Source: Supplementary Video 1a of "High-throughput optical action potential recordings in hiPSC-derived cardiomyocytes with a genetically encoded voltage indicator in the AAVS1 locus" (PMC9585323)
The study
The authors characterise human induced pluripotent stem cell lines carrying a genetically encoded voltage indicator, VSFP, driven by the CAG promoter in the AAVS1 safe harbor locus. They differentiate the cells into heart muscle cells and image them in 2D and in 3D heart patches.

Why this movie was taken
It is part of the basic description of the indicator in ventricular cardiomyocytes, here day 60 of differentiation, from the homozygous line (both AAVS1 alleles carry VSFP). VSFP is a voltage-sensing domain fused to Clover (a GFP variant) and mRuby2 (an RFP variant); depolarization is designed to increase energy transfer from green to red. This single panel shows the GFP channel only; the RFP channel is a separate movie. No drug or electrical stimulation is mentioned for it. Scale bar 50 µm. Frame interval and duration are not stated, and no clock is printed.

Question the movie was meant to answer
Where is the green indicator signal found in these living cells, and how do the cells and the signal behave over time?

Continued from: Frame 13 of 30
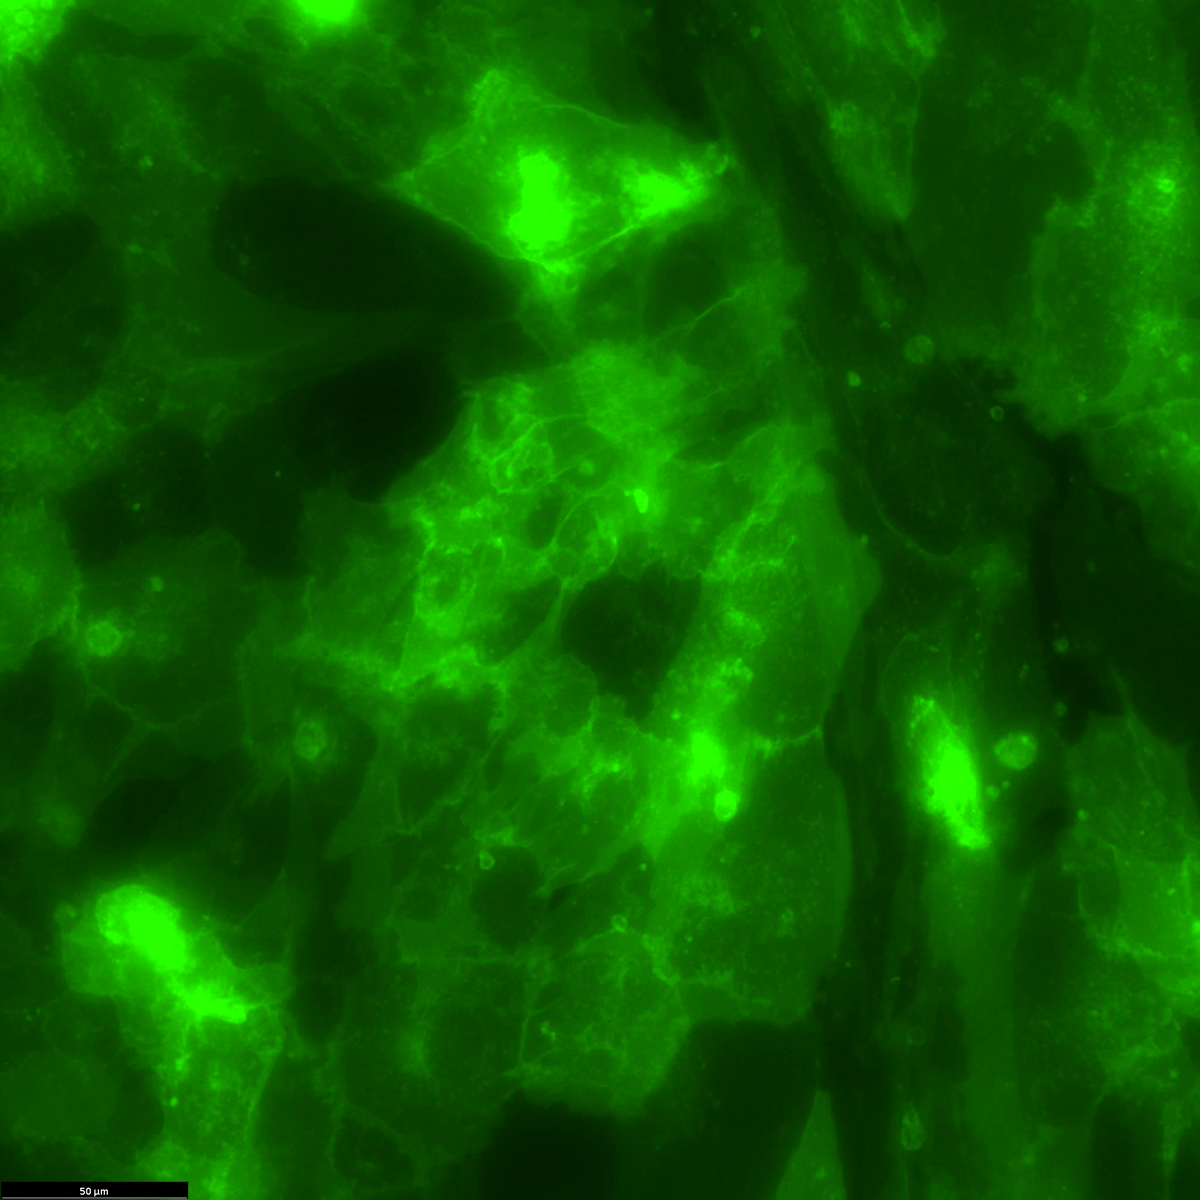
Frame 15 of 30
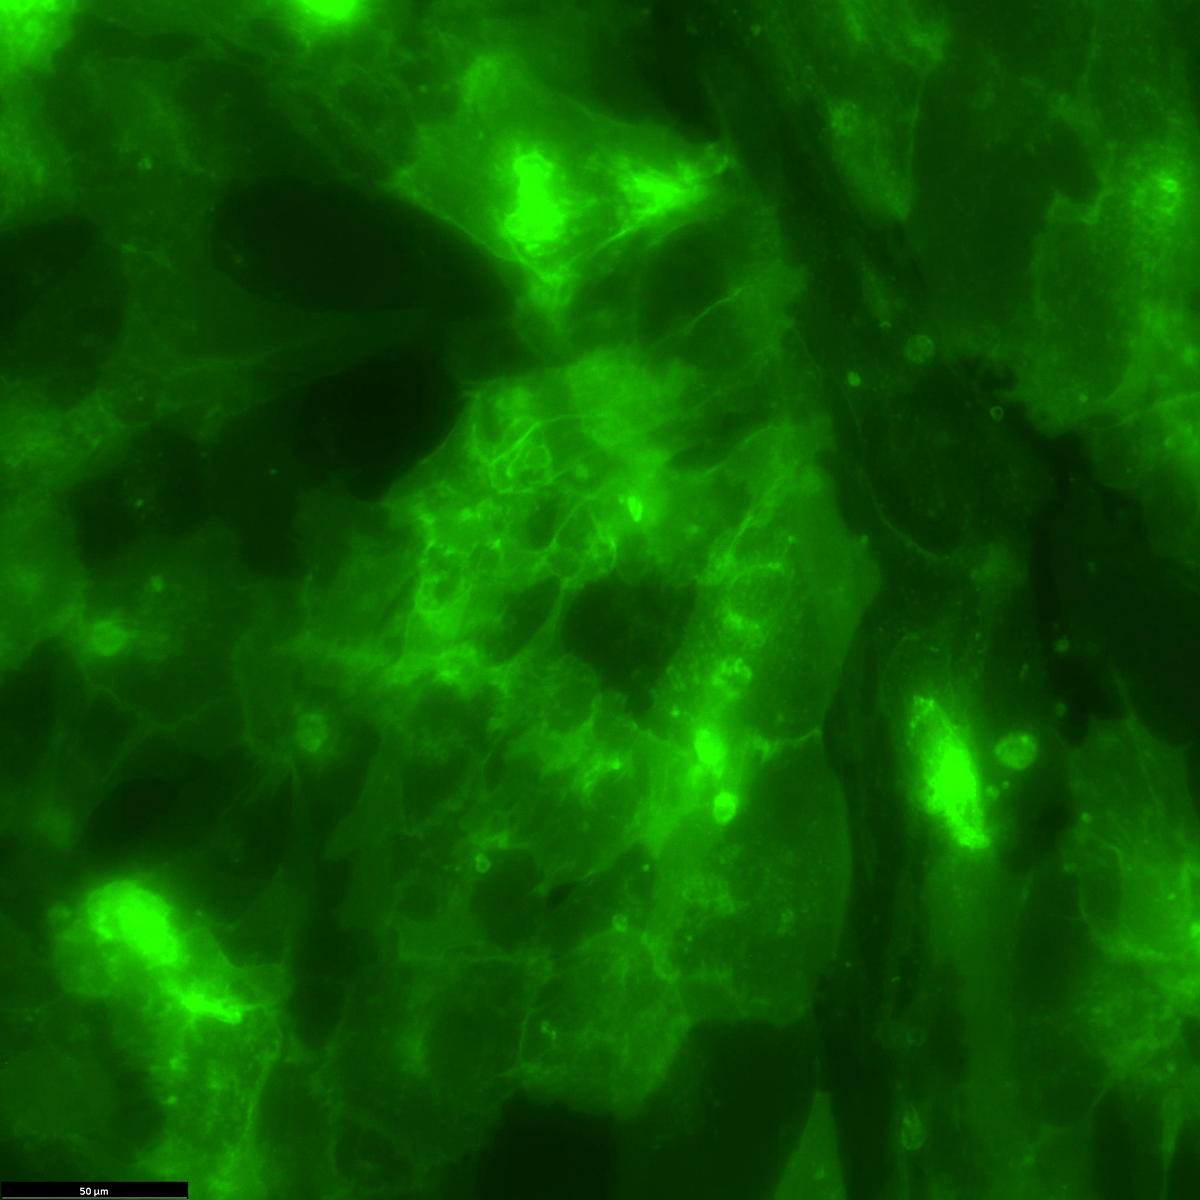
The sheet is caught in two displaced frames in a row, which Clover suggests belong to different moments of beating, probably late relaxation and then a contraction near its peak. In the first, the central spot is already about 1 µm toward the left-hand cells, the left-hand ring has risen by more than 1 µm, and the lower-left cell is drawn about 2 µm outward. In the second, the spot reaches about 2.5 µm, the ring about 2 µm and the lower-left cell about 3 µm. These paths reverse the last recoil, which supports repeated pulling by several contracting sites. The spot is compact again in the second frame, as expected near peak shortening, when cells move slowly.

Clover in the first frame is almost at rest level over the field, so those cells have probably repolarized but not finished recoiling. In the second it is about 3% lower, with 6% in the upper cell and about 1% in the anchored elongated cell. Depolarization probably contributes to that field-wide fall. The upper cell also changes focus and thickness, which add to its larger dip. If the reading is right, a whole new beat began within one frame interval.

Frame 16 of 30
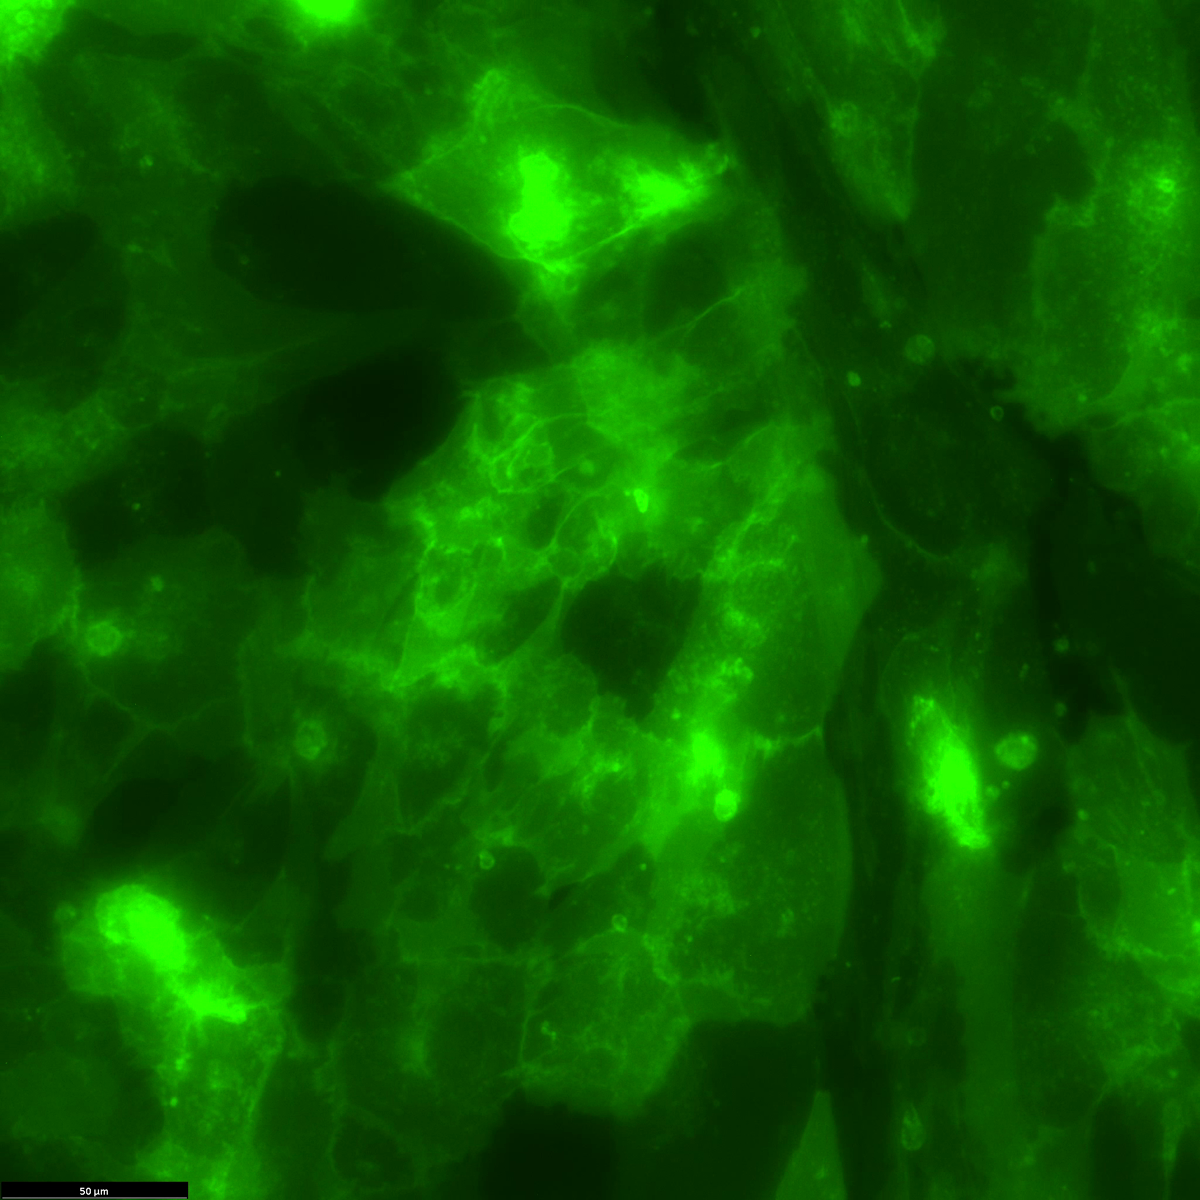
The sheet relaxes, and the pulled cells recoil along the paths they took during shortening, completing another beat. The bright internal spot in the central cluster moves back about 2–3 µm, away from the left-hand cells, while the inner left-hand ring drops away by about 2 µm and the lower-left cell returns some 3–4 µm toward the centre. This near-complete reversal within one frame interval supports the earlier reading of near-peak shortening. Calcium removal from the cytosol probably lets the myofilaments release, and stretched neighbours and matrix pull the cells back. The elongated cell beside the dark strip again stays put.

VSFP sharply outlines the upper cell, the outermost ring and a cell border at the far left, so these membranes have returned to the focal plane. Clover brightens by about 3% over the field, by 6–7% across the upper cell and by about 1% in the anchored cell. Repolarization fits the field-wide part. Returning focus and thickness probably supply up to about half of the upper cell's gain, judging from mRuby2 in the same cell during similar movements.

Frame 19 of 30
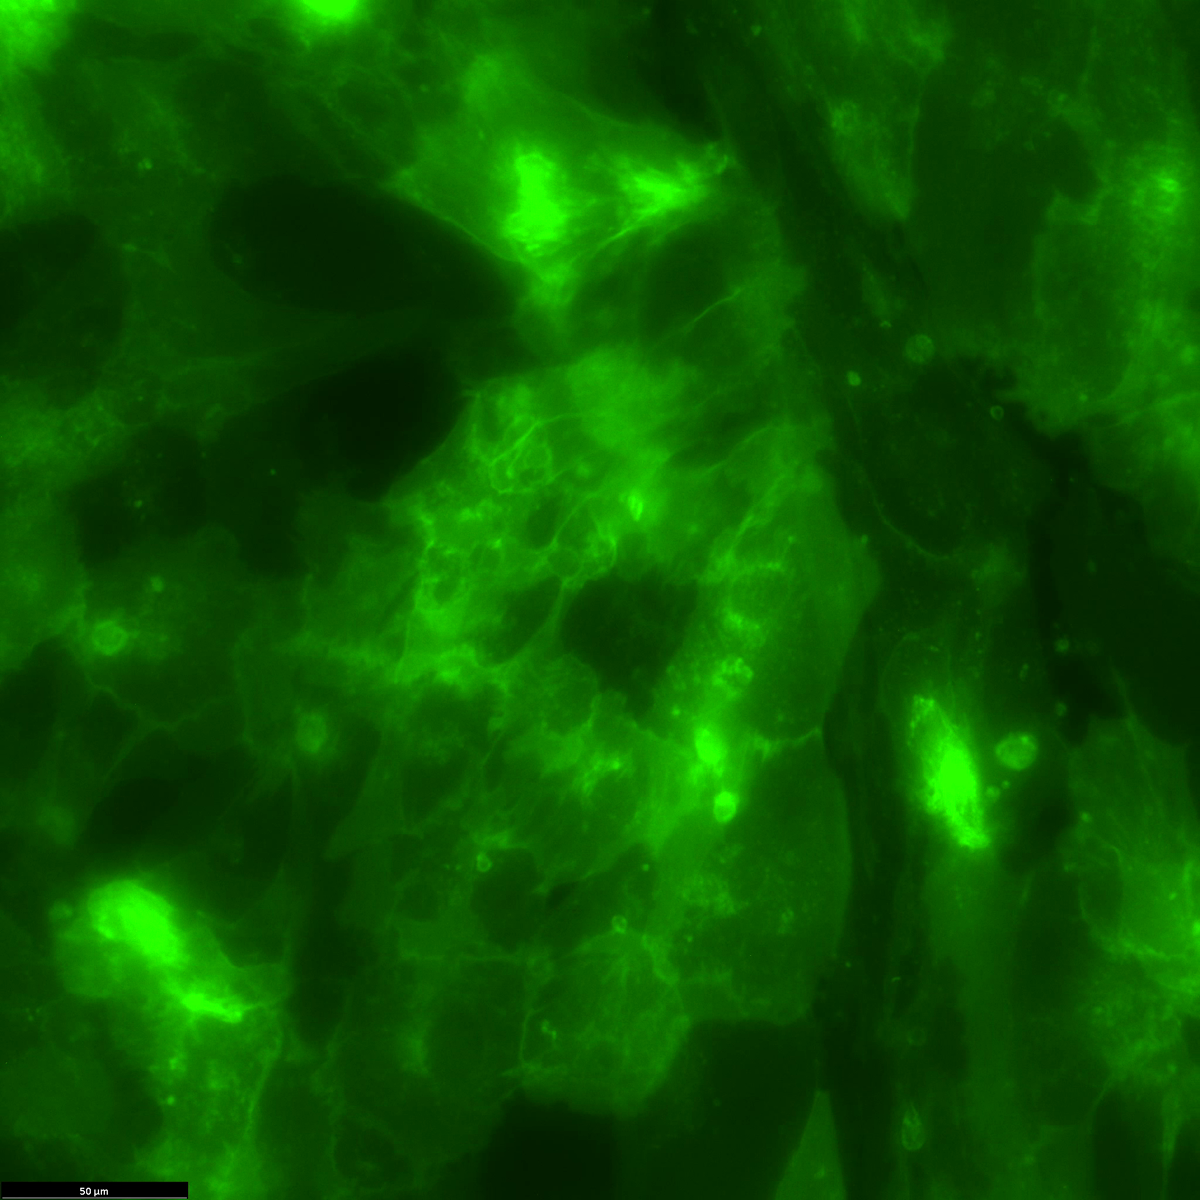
The sheet finishes a slight residual recoil, rests and then contracts again. The lower-left cell and inner ring sit about 0.5 µm from rest in the first frame, then all cells are at rest. In the last frame the central spot moves about 2 µm toward the left-hand cells, the inner left-hand ring rises by about 1.5 µm and the lower-left cell is pulled about 2–3 µm outward. These are the paths of the last beat, so the same cells probably shorten against the same attachments each time. The pause is longer than most recent ones, but beats may fall between frames, so it does not prove an irregular rhythm.

Clover stays steady during rest and then falls by about 4% across the field and 7% in the upper cell and in cells beyond the strip. The dip is deeper than at the larger displacement of the last beat, as expected if these cells are still shortening and fully depolarized. The anchored elongated cell dims by about 2% without moving. That could be its own voltage signal, or partly out-of-focus light from excited neighbours, so it need not be electrically quiet.

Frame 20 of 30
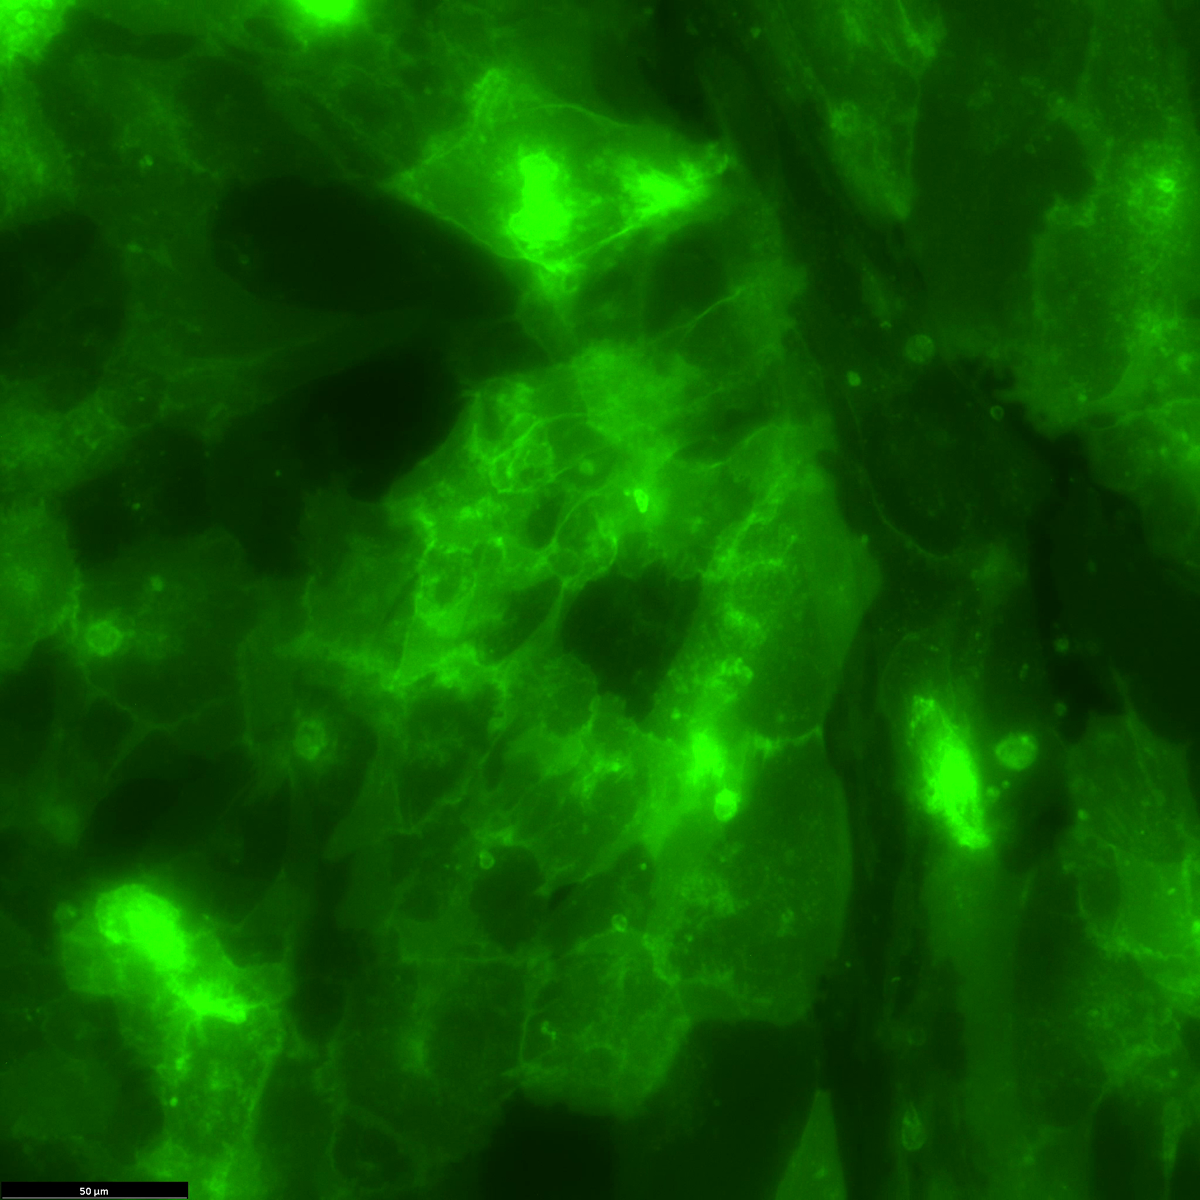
The sheet relaxes again, and the pulled cells recoil to their resting positions within one frame interval, so the contraction of the last note was brief. The central spot moves back about 2 µm away from the left-hand cells, the inner ring drops by about 1.5 µm, and the lower-left cell returns about 2–3 µm toward the centre. The contractile machinery has probably released as cytosolic calcium fell, leaving elastic tension to restore cell shape.

Clover recovers by about 4% across the field, which repolarization would produce. VSFP also outlines the upper cell and the border of a far-left cell more sharply, and returning focus adds to the gain there. The upper cell's brightest areas are saturated, so their growth is a poor measure of voltage. Cells beyond the dark strip brighten by about 7% as their membranes sharpen, and the elongated cell, which stays fixed, gains about 2%. Passive tugging should change focus but hardly the brightness of still cells. The cells beyond the strip therefore probably share the electrical beat, and the strip is neither a complete mechanical nor a complete electrical boundary.

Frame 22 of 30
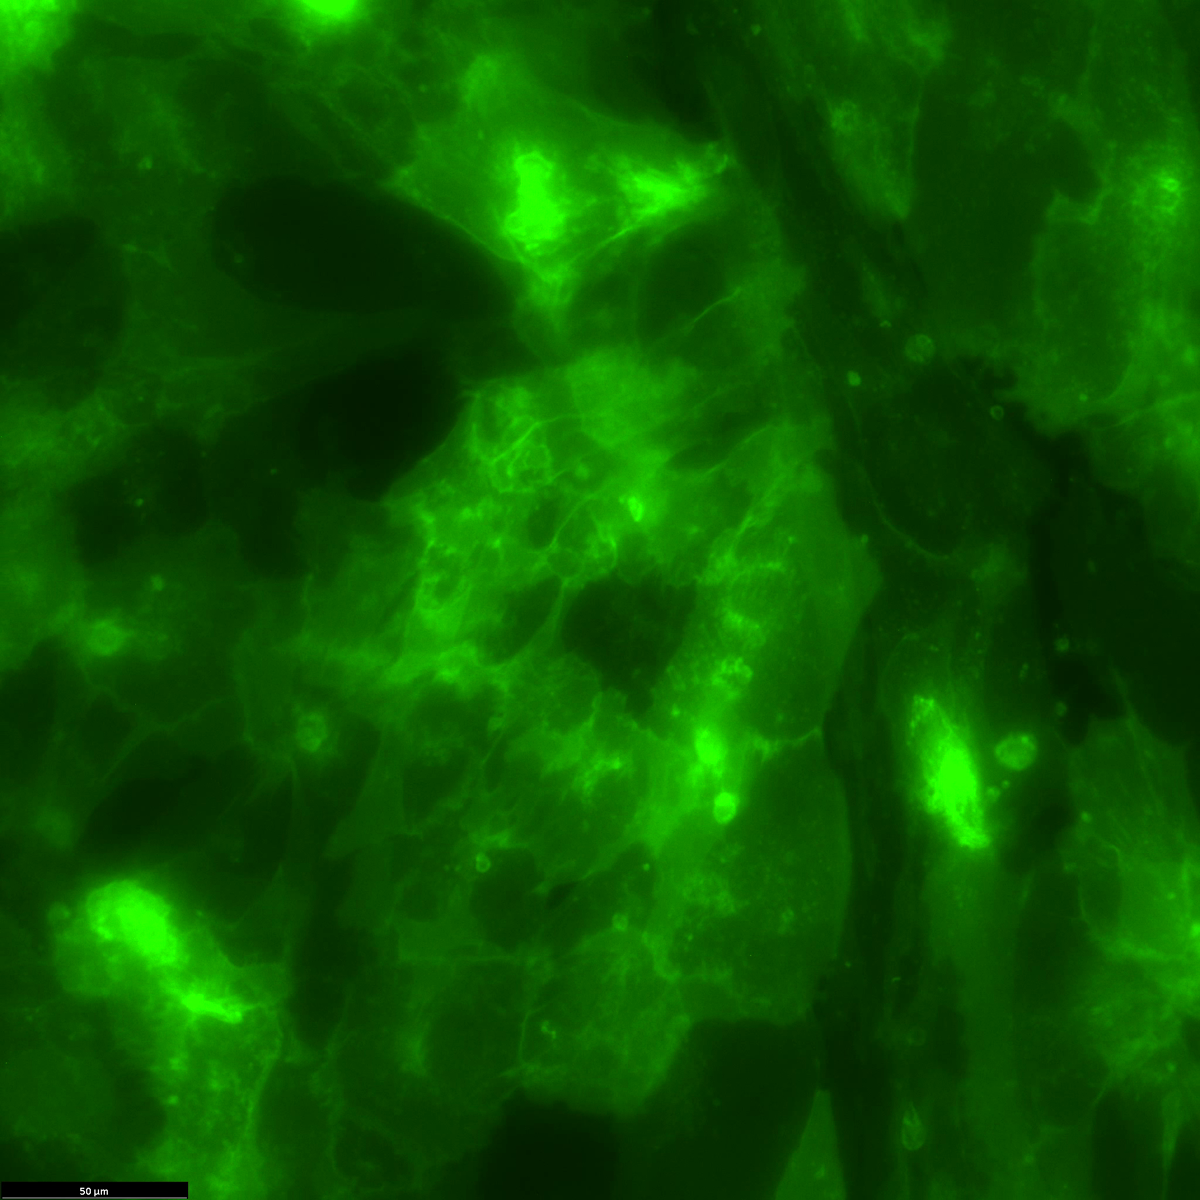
The sheet rests through the first step and then contracts in the second, pulling its cells along the familiar paths. The bright internal spot in the central cluster moves about 2.5 µm toward the left-hand cells, the inner left-hand ring rises by nearly 2 µm and the lower-left cell is drawn about 3 µm outward, while the elongated cell beside the dark strip stays fixed. Frames showing movement or field-wide dimming have come one to four frames apart, so the frames do not establish a regular rhythm, and beats missed between them could hide the true rate.

Clover dims by only about 2% across the field, half of the fall in the previous beat, although the tissue is pulled at least as far. This mismatch suggests that cells near peak shortening have already begun to repolarize. The upper cell falls by about 5%, but its border and the outermost ring blur, so focus and thickness probably supply much of that. Membranes beyond the strip soften and Clover dims there too, which supports those cells sharing the beat.

